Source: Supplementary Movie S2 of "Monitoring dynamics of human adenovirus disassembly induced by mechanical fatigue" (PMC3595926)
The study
The authors scan single adenovirus particles again and again with an atomic force microscope (AFM) at about 100 pN, well below the force that breaks the shell, and compare mature wild-type virions with immature ts1 mutant virions.

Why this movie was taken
It follows one mature particle (human adenovirus type 5, Ad5GL vector) adsorbed to mica in buffer at 20°C. No fluorescent marker is used: the AFM reports surface height. The title card says 3D rendered topography. Particles were viewed along a 3-fold axis, with a triangular facet facing the tip and a penton at each of its corners. Images were 128 × 128 points over 300 × 300 nm, aligned into a movie. The closing part shows a cumulative map: darker grey means shell removed earlier, and red, green and blue contours mark early, medium and late removal; pink dashed lines appear to be a drawn icosahedral outline. Interval and scale for this particle are not given; another mature particle was imaged 61 times in 174 min.

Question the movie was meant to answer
How does the surface of a mature virion change during repeated scanning, where and in what order?

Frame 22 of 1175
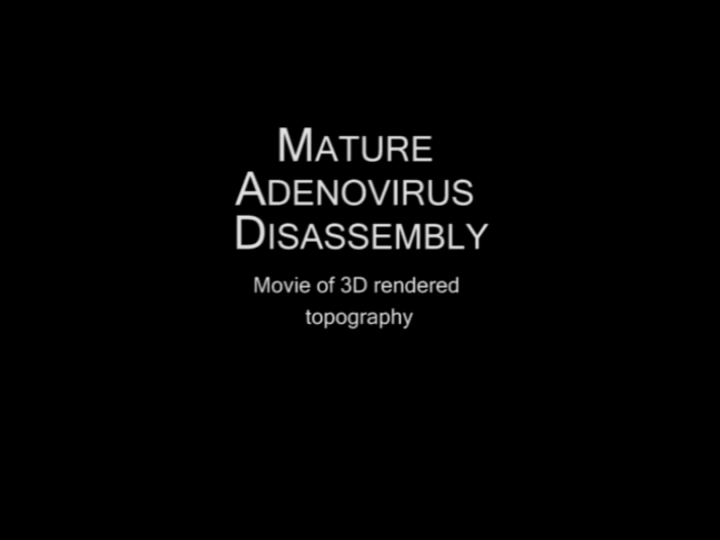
The system is a single mature adenovirus virion, a protein shell that has to survive outside the cell yet come apart in steps once inside. From other work, 240 hexon trimers form the icosahedral facets, and 12 pentons, each a pentameric base carrying a fibre, plug the vertices. Minor proteins such as IX on the outside and IIIa, VI and VIII on the inside help hold hexons together around a core of double-stranded DNA condensed by proteins VII, V and mu. During maturation the viral protease cleaves several of these precursors, which loosens the core and primes the shell. In cells, early penton loss lets protein VI escape and disrupt the endosome, and the partly dismantled capsid then carries the genome to the nuclear pore. Immature ts1 virions lack this processing and fail to uncoat properly.

Here repeated tapping at about 100 pN replaces the cell's cues with mild mechanical fatigue, asking which subunits are held most weakly: probably the pentons, then their neighbouring hexons. Surface height alone will report the losses.

The virion's state is not yet visible: this frame is only a title card naming mature adenovirus disassembly, so whether the shell starts intact must wait for the first topograph.

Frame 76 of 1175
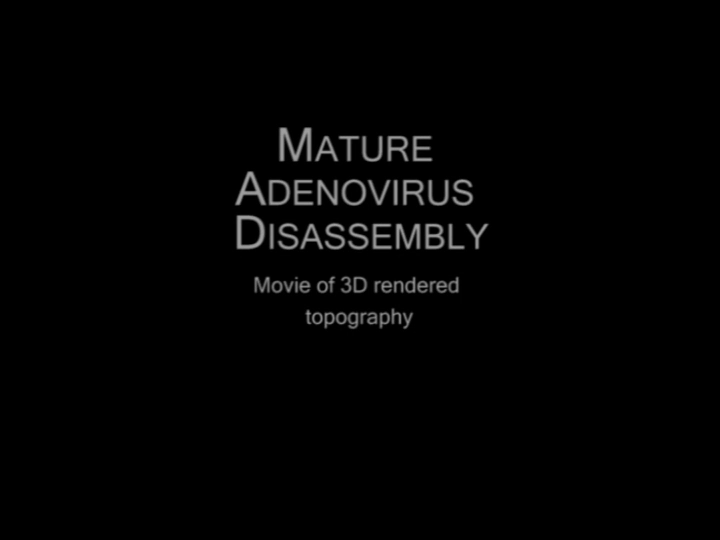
The virion has still not been shown: the title card is only fading out, so this interval says nothing about whether its pentons and hexons are in place, and no time under the tip can be counted from it. The state of the shell at the start of scanning remains open. The first topograph will set the baseline, and it matters because a vertex already missing its penton at that point would have been lost before imaging, during purification or adsorption to mica, and could not be credited to the repeated tapping.

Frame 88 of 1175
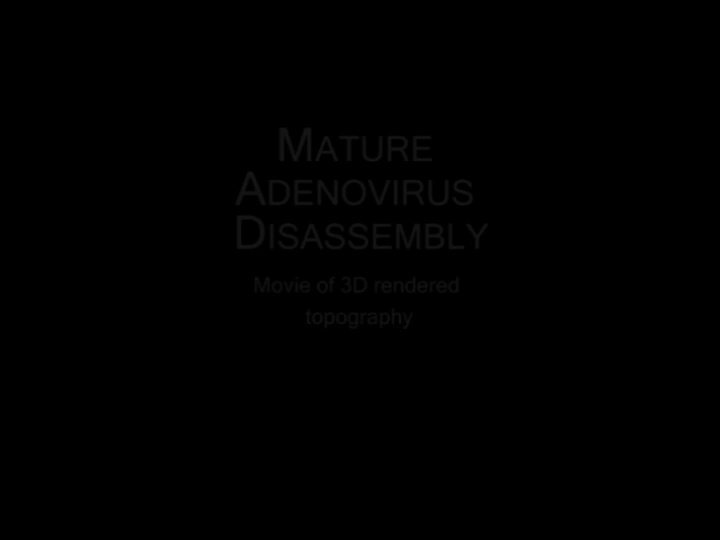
The virion is still out of view: only the last trace of the title remains, so nothing has been learned about its pentons, hexons or core, and the dimming is a video transition rather than any change in the particle. The baseline topograph is still to come, and the order of capsid loss can only be read from that point on.

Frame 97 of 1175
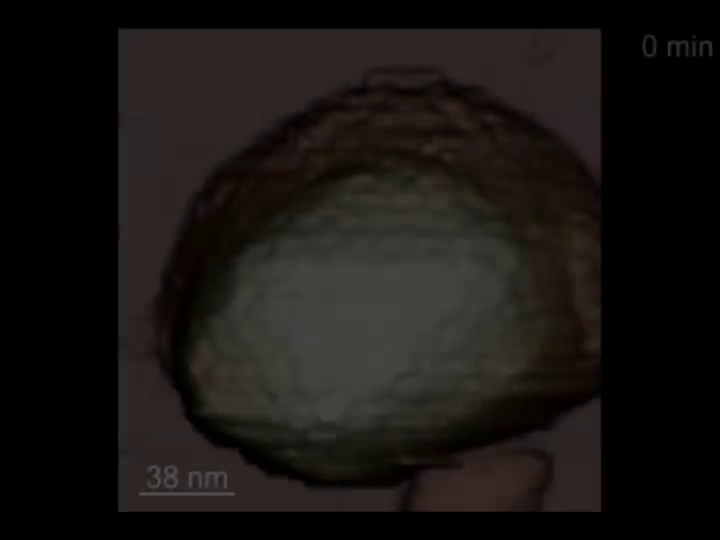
The mature virion is now in view at 0 min, and its shell looks closed: it rises from the mica as one dome with no open pit or gap in the part facing the tip. Its top is a broad, roughly triangular plateau, as expected if hexon trimers still tile a facet lying flat under the tip, with a penton position at each of its three corners. By the scale bar the particle spans about 180 nm, nearly twice the roughly 95 nm capsid known from other work (PMC10081844). The tip's own width is added to the flanks and explains part of this, but so large an excess also leaves the bar itself in doubt, so the steep sides say little about subunits there.

Individual pentons cannot be judged yet, because the frame is still fading in and the plateau has no height detail, so a vertex already empty could be missed. The low lump on the mica beside the virion could be shed capsid protein or unrelated material; it was there at the start, so later tapping did not produce it.

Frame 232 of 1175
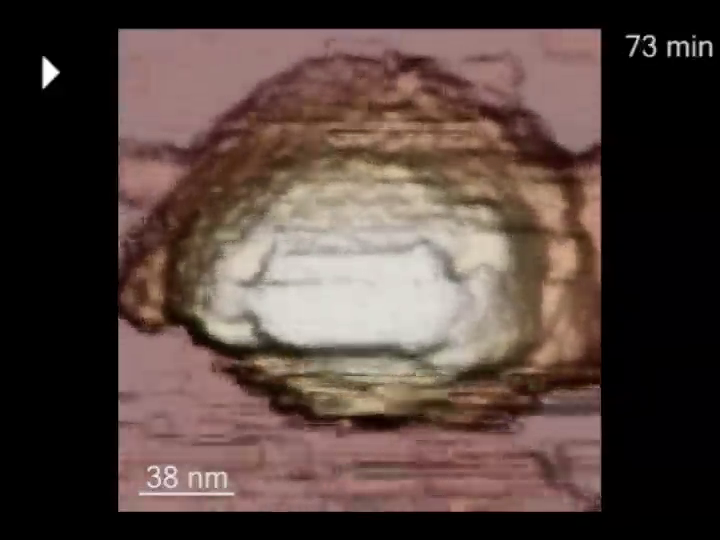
The virion comes apart vertex first. At 3 min its upper facet still shows no clear gap. One corner is notched at 6 min, a second at 11 min, and a depression marks the third at 28 to 31 min. The likely explanation is that the pentons left one by one: each sits among five peripentonal hexons, and maturation is known to weaken its hold. Because the early facet looked closed, these losses probably occurred during scanning.

The third corner then becomes the weak side. The flank just outside it looks slightly nibbled from 34 min and is clearly cut back by 45 min. By about 70 to 73 min that corner of the facet is gone, leaving a straight step about two-fifths of the way from the corner to the opposite edge. The step may be a break between rows of hexons, but it also runs nearly along the scan lines, so the tip could have set its direction. The first two notches change little, so early penton loss does not by itself make a vertex unravel fastest. Their steady position also argues against the particle simply rolling.

New low patches on the mica and streaks below the break suggest loose capsid or core material dragged by the tip; height cannot tell which.

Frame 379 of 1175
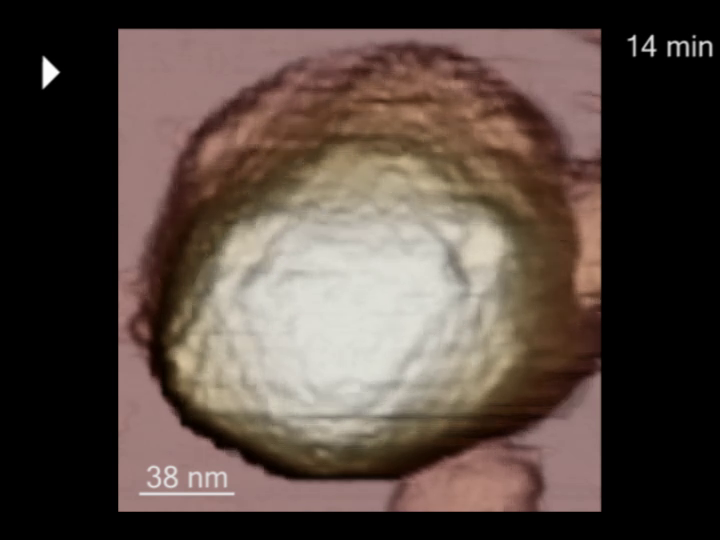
The virion ends its first run by losing its facet in stages. After the flank erosion up to 73 min, the topograph at 76 min shows the raised facet cut back to a narrow band along the edge between the first two vertices, with a lower shelf beside it and bare-looking mica where the weak flank stood. By 79 to 81 min that band is broken up too, leaving a ragged remnant with a deep gap. Most of the visible loss therefore falls within about 8 min, but in at least two steps. Once hexon rows are broken, the remaining shell probably has too few neighbour contacts to carry the tip load. The straight margins of the last image come from alignment, so the remnant's true outline is uncertain.

The same particle is then replayed from 0 min, with the authors' labels marking penton release. One vertex opens by 6 min and a second by 11 min, and both stay open at 14 min while the facet between them remains whole. Single pentons therefore seem to leave separately, minutes apart, without immediately unzipping their hexon neighbours. The third vertex shows no clear gap yet.

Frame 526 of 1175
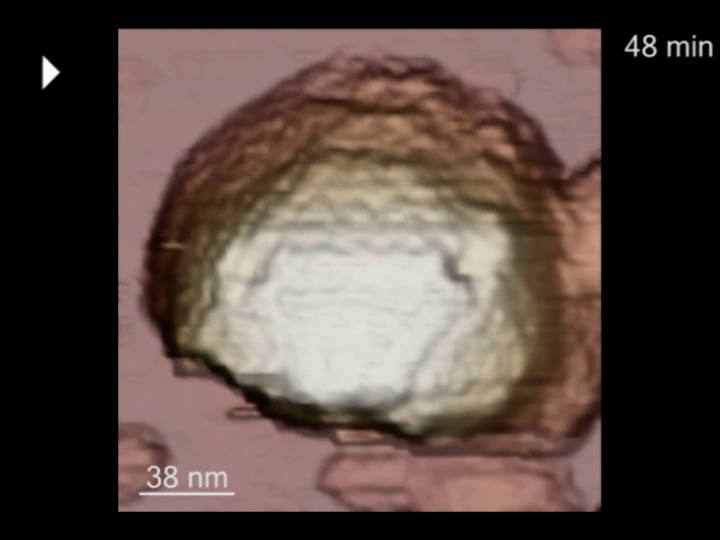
The virion passes from losing single pentons to losing connected shell. The third vertex of the facet opens by 28 min, well after the other two at 6 and 11 min, so the three pentons leave separately. By 34 min, where the authors mark the start of crumbling, the flank just outside this last vertex is slightly nibbled, and the damage spreads along the flank by 39 min. By 45 min a large piece of that flank is missing and the broken edge has reached the third vertex, and at 48 min the authors mark the break as crumbling.

The break runs obliquely to the scan lines, so it is probably a real fracture between capsomers. It starts low on the flank rather than at the rim of the vacancy, so a missing penton may weaken the area without choosing the first hexons to go; unseen side vertices could contribute. The other two vertices stay open but stable. Short streaks along the edge suggest loose fragments moved by the tip.

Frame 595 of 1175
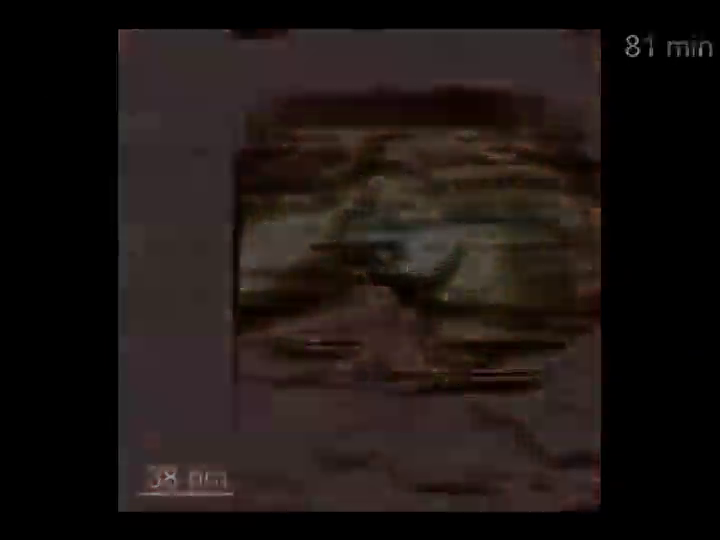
The virion's shell keeps unravelling around the third vertex, and then the facet fails in steps. Between 48 and 64 min the break eats into the flanks on both sides of that vertex. By 70 min it has cut a broad step across the facet, about two-fifths of the way toward the opposite edge. A facet edge spans five capsomer spacings between pentons, so roughly two hexon rows are gone. The other two vertices remain open but steady, so hexons probably leave where a broken edge has already cost them neighbours.

Below the step at 70 min lies a ragged shelf, wider than the flank left at 56 min. It may be exposed core, collapsed shell or debris dragged by the tip, and height cannot separate these. By 76 min this shelf is gone down to about mica level, and the raised facet has shrunk to a band about one hexon row deep along the edge between the first two vertices.

By 81 min that band has broken too, and a deep gap, close to mica level, reaches under the facet's former centre, so core was probably lost or displaced there. A tall fragment still stands beside the gap. The final fading is only a video transition.

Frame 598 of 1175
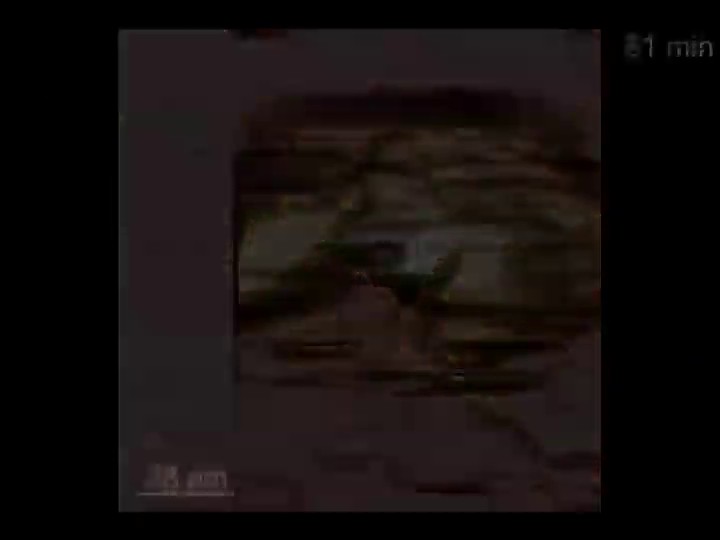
The virion does not change over this interval: the clock still reads 81 min, and the same topograph is simply fading out, with the tall fragment still standing beside the deep gap. The dimming is a video transition, so it adds no further loss of hexons or core.

If this replay ends here, as the first run did, 81 min is where the record stops and not necessarily where disassembly stops. The fragment still standing could be a patch of hexons holding together through its remaining neighbour contacts, or condensed core stuck to the mica. A single height image cannot tell these apart or show whether the remnant would have lasted through more scanning.

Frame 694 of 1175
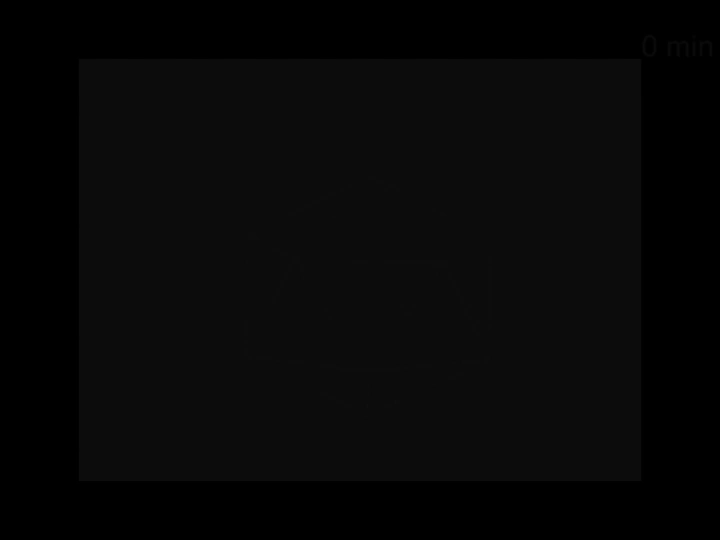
The virion itself is not imaged in this interval: after the last topograph a new title announces time cumulative disruption maps, and the clock returns to 0 min. The particle is about to be retold a third time, as the authors' record of where shell was lost; this is a new way of showing loss and not recovery of the broken particle.

The map panel is only beginning to fade in and is still almost black, so its tone says nothing yet about capsid removal. A dashed outline, barely detectable, appears to be the authors' icosahedral model. Such a model can place expected penton positions but does not show that pentons are there. If the map scores loss relative to the first topograph, a vertex already empty at 0 min would stay blank.

The map should test the earlier reading, that three vertices open separately and the third side then becomes weak. Dark patches confined to corners would fit penton release, while patches spreading through the adjoining facets would fit progressive hexon loss.

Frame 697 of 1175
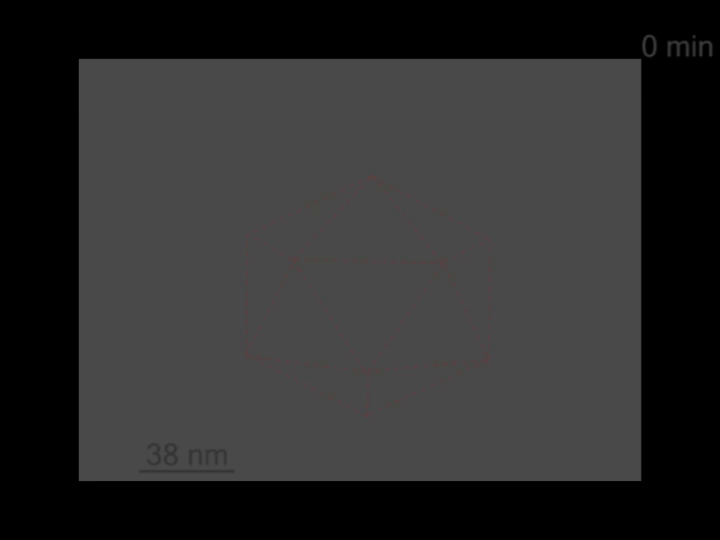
The virion has not changed: the clock still reads 0 min and the loss map, still dark and only fading in, scores no penton or hexon removal.

The authors' icosahedral model is becoming legible. The facet facing the tip has a penton position at each corner, and six more vertices lie around the rim. By this panel's bar the model is about 100 nm across, with facet edges of about 60 to 65 nm. The three penton vacancies marked on the topographs lay 76 to 87 nm apart by the same 38 nm bar, whereas an icosahedron 95 nm across its vertices should have edges near 50 nm. The two views therefore cannot share one true scale. The topographs were probably shown larger than their bar implies, so lengths are safer as fractions of a facet.

The model also puts the weak side in context. Five facets meet at the third vertex, and one edge runs from it to a rim vertex the tip sees poorly. Hexon loss starting low on that flank could therefore begin near either vertex, and the first scored patches may help to separate these.

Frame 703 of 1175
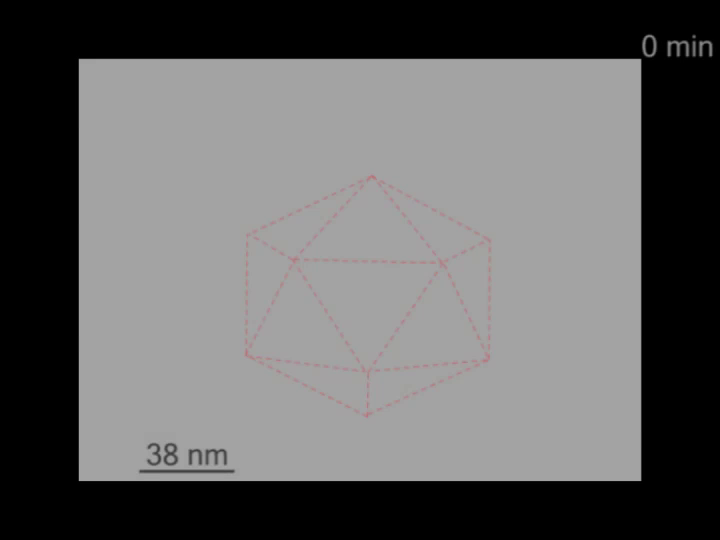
The virion shows no disassembly over this interval: the clock stays at 0 min and the loss map is an even grey that is still brightening, so no pentons or hexons have yet been scored as lost. The grey belongs to the video's fade and not to shell removal, which matters because grey is this map's code for loss.

With the authors' icosahedral model now clear, its shape limits what can be measured. Seen exactly along a 3-fold axis, an icosahedron should be about 15% longer from rim vertex to opposite rim vertex than from side to side, but this outline is nearly equal in both directions. It was probably stretched in display, because a tilted particle would also push the near facet off the centre of the outline, where it still sits. The model can assign later losses to a vertex or a facet, but patches on the foreshortened flanks, including the weak side, should not be converted into hexon counts.

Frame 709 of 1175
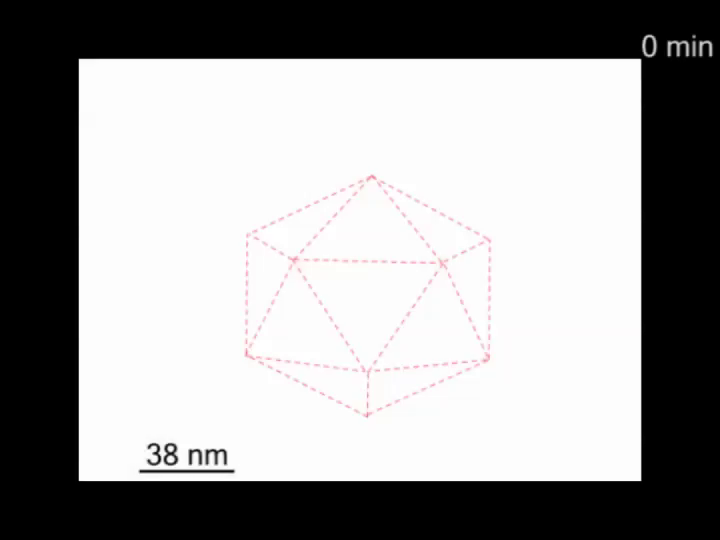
The virion still shows no scored loss of pentons or hexons: the clock stays at 0 min, and the loss map has finished fading in and is blank inside the authors' icosahedral model, including at all three corners of the facet and on the weak flank.

This blank state is the true zero of the map, so any grey that now stays in place can be read as capsid removed under the tip. It does not prove that every penton was present, since the map probably scores change from the first topograph and not the absolute state of the shell.

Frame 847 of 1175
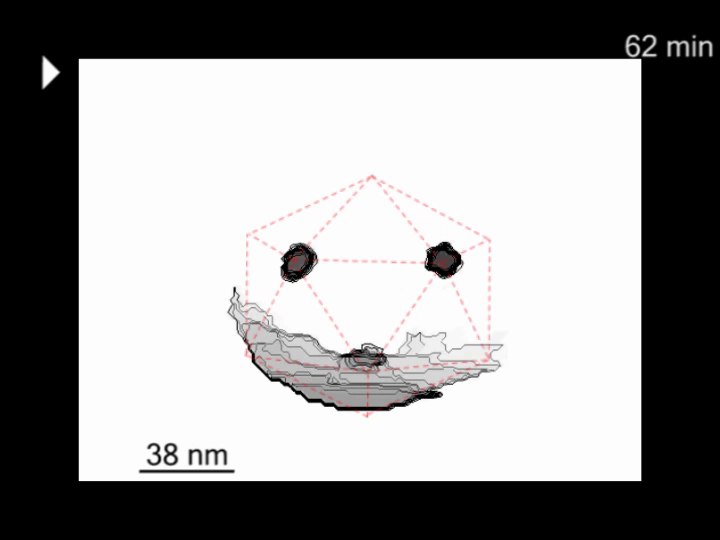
The virion loses shell in two modes: isolated single capsomers, then connected hexons. One facet vertex is scored as open at 6 min, a second by 11 min and the third by 28 min. The first two patches mostly darken, because the map is cumulative; their outlines grow from about 12 to 16 nm to about 17 or 18 nm across by 62 min. That fits one missing penton at each vertex, since losing the ring of peripentonal hexons as well would leave a much larger hole.

At 34 min, the same time the topographs first looked nibbled, a separate strip is scored on the lower flank, near a rim vertex, with unscored shell still between it and the third vertex. By 45 min the strip has reached that vacancy. It has climbed one flank by 50 min and the other between 56 and 62 min. The break therefore reached the third vertex from outside. An unseen penton loss at the rim, or stronger sideways tip load on the steep flank, could have started it. Loss then probably spreads where hexons already lack neighbours.

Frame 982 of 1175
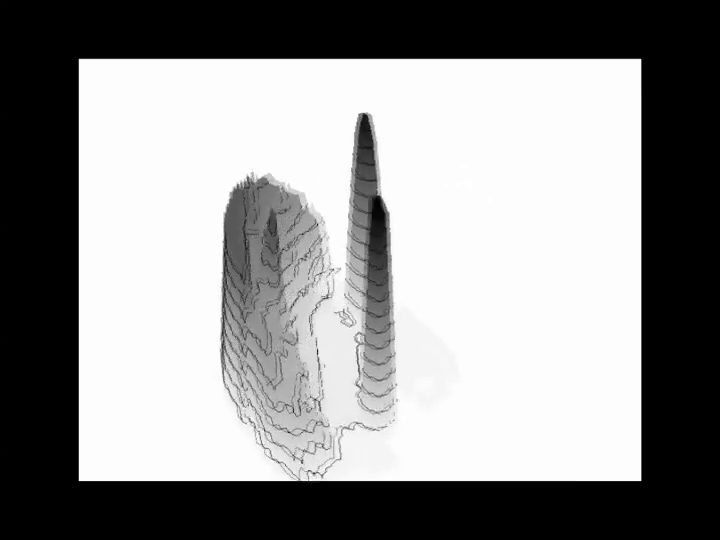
The virion's remaining facet gives way late and in steps. Along the midline from the third vertex to the opposite edge, loss has entered about 15% of the facet at 62 min and still under 30% at 70 min. It jumps to nearly half by 73 min and to almost nine-tenths by 79 min, within one scan of the same steps in the topographs. Hexons there have probably lost too many neighbours to bear the tip. From other work, protein IX ties the central nine hexons of each facet into a unit (PMC3386624), but here the cut crossed that unit before the rest went, so the nine did not leave together. Sinking into an emptied core could also lower the surface.

A very pale patch spreads over the far facets only at 81 min. Pale means late in this map, not shallow. It comes from the last, misaligned topograph, and about a fifth of it lies over that image's blank margin, so its extent is uncertain.

The virion does not change during the rotation that follows: the spires are the loss map drawn in relief, apparently tallest where shell left earliest, not protruding fibres. Two tall isolated spires mark the first pentons. A shorter one, just above the flank ridge, marks the third, and the facet lies almost flat. This supports separate penton release, then flank erosion, then facet failure.

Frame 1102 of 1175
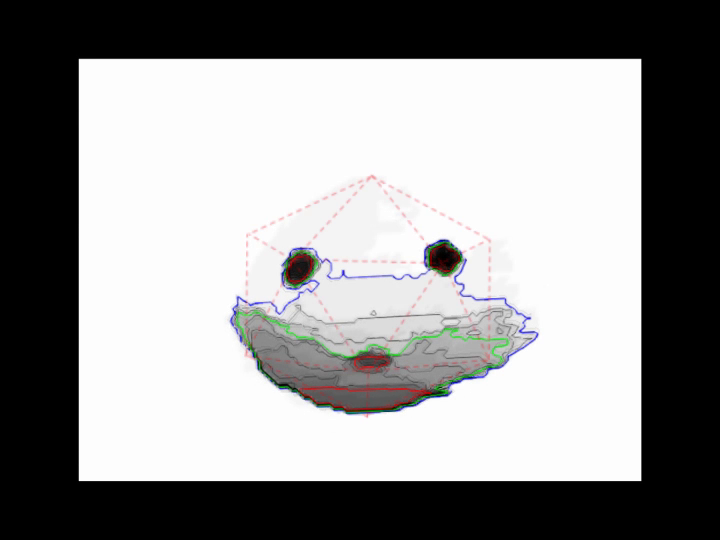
The virion undergoes no new disassembly here: the loss map turns back to face the tip, and the authors' early, medium and late contours now condense its history. The first two vertices carry all three contours tightly nested, so their holes widened only slightly while shell was failing elsewhere. Peripentonal hexons there probably held through contacts with neighbouring hexons and cement proteins, even without a penton.

The third vertex and the outer flank strip have separate early contours, which again supports two initial sites that later joined. The medium contour spreads sideways around the flank and only just past this vertex. The late contour then takes most of the facet, stopping within roughly one hexon's width of the edge between the first two vertices.

That stopping place matches the single band of facet seen just before the final collapse, so it marks the last shell to hold. Because the front crossed the facet in steps, one protein IX-bound plate of nine hexons leaving whole is unlikely, though sinking over lost core remains possible. Disassembly began strongly one-sided, perhaps partly because the tip loaded one flank harder. The far facets are marked only by the palest tone, so they were scored last, and not necessarily damaged least.

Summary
The mature adenovirus virion is a metastable hexon shell, with pentons plugging its vertices and minor proteins cementing its facets around condensed DNA. From other work, protease maturation weakens this assembly so that it can uncoat stepwise in the cell. Here, repeated tapping supplied the stress. At 0 min the upper facet looked closed. One vertex opened by 6 min, a second by 11 min and the third by 28 min, probably by separate penton losses. At 34 min the flank outside the third vertex was nibbled and the map scored a separate strip there. By 45 min this break had joined that vacancy, and it then spread along both flanks, cutting a step across the facet by 70 to 73 min. At 76 min only a narrow band of facet stood between the first two vertices, and by 81 min that too was broken, leaving a deep gap beside a tall fragment. The accelerating failure suggests that hexons leave more easily once neighbours are missing, perhaps helped by core loss. In a later study of the same type, too, particle volume fell abruptly only after the three visible pentons had gone (PMC10081844). No recovery was seen; later sections replay or map the same particle.

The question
The surface opened first at the facet's three vertices, one after another, then lost connected shell from one flank, and finally lost most of the facet between the vertices in steps. The movie answers where and in what order clearly for the tip-facing surface (379 and 526 for vertex opening and crumbling, 595 for collapse, 847 to 1102 for the cumulative map). It answers the molecular question only partly: penton and hexon identities are inferred from position and hole size, and core release cannot be separated from shell sinking. Lengths are rough, because the topographs and the map carry the same 38 nm bar but give the vertices different spacings. This is one particle, its underside is hidden, and there is no unscanned or ts1 control here. The order is not universal: in another mature particle of the study the authors mark crumbling and a penton release together, at 14 min.

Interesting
1. The first two vacancies widened only from about 12 to 16 nm to about 17 or 18 nm (map scale) while shell failed elsewhere. A second mature particle of the study also kept small vertex holes for about 40 min. Peripentonal hexons may be well held even without a penton, perhaps by protein IIIa or neighbouring hexons. I am fairly confident of the stability, less of the cause. Test: compare hole widening in many particles, including capsids with weakened IIIa contacts.

2. Flank loss began outside the third vertex, separated from it by unscored shell. A hidden rim penton loss or sideways tip load could have started it. In another mature particle the worst side lay about a quarter turn away, so one fixed tip direction may not be the whole cause, if both were scanned alike. I am confident of the separation in the map, but unsure of the cause. Test: rotate the scan direction and vary force; a tip effect should move the weak flank.

3. The facet failed late but in steps: the front had crossed under 30% of it at 70 min, nearly half at 73 min and almost nine-tenths by 79 min on the map. From other work, protein IX binds the central nine hexons into a stable plate (PMC3386624), yet the break cut through that plate. Tip load or a sinking core may have overcome the IX contacts. I am confident of the steps, not of the cause. Test: image IX-deleted virions, scan faster, and add a DNA dye with simultaneous fluorescence.

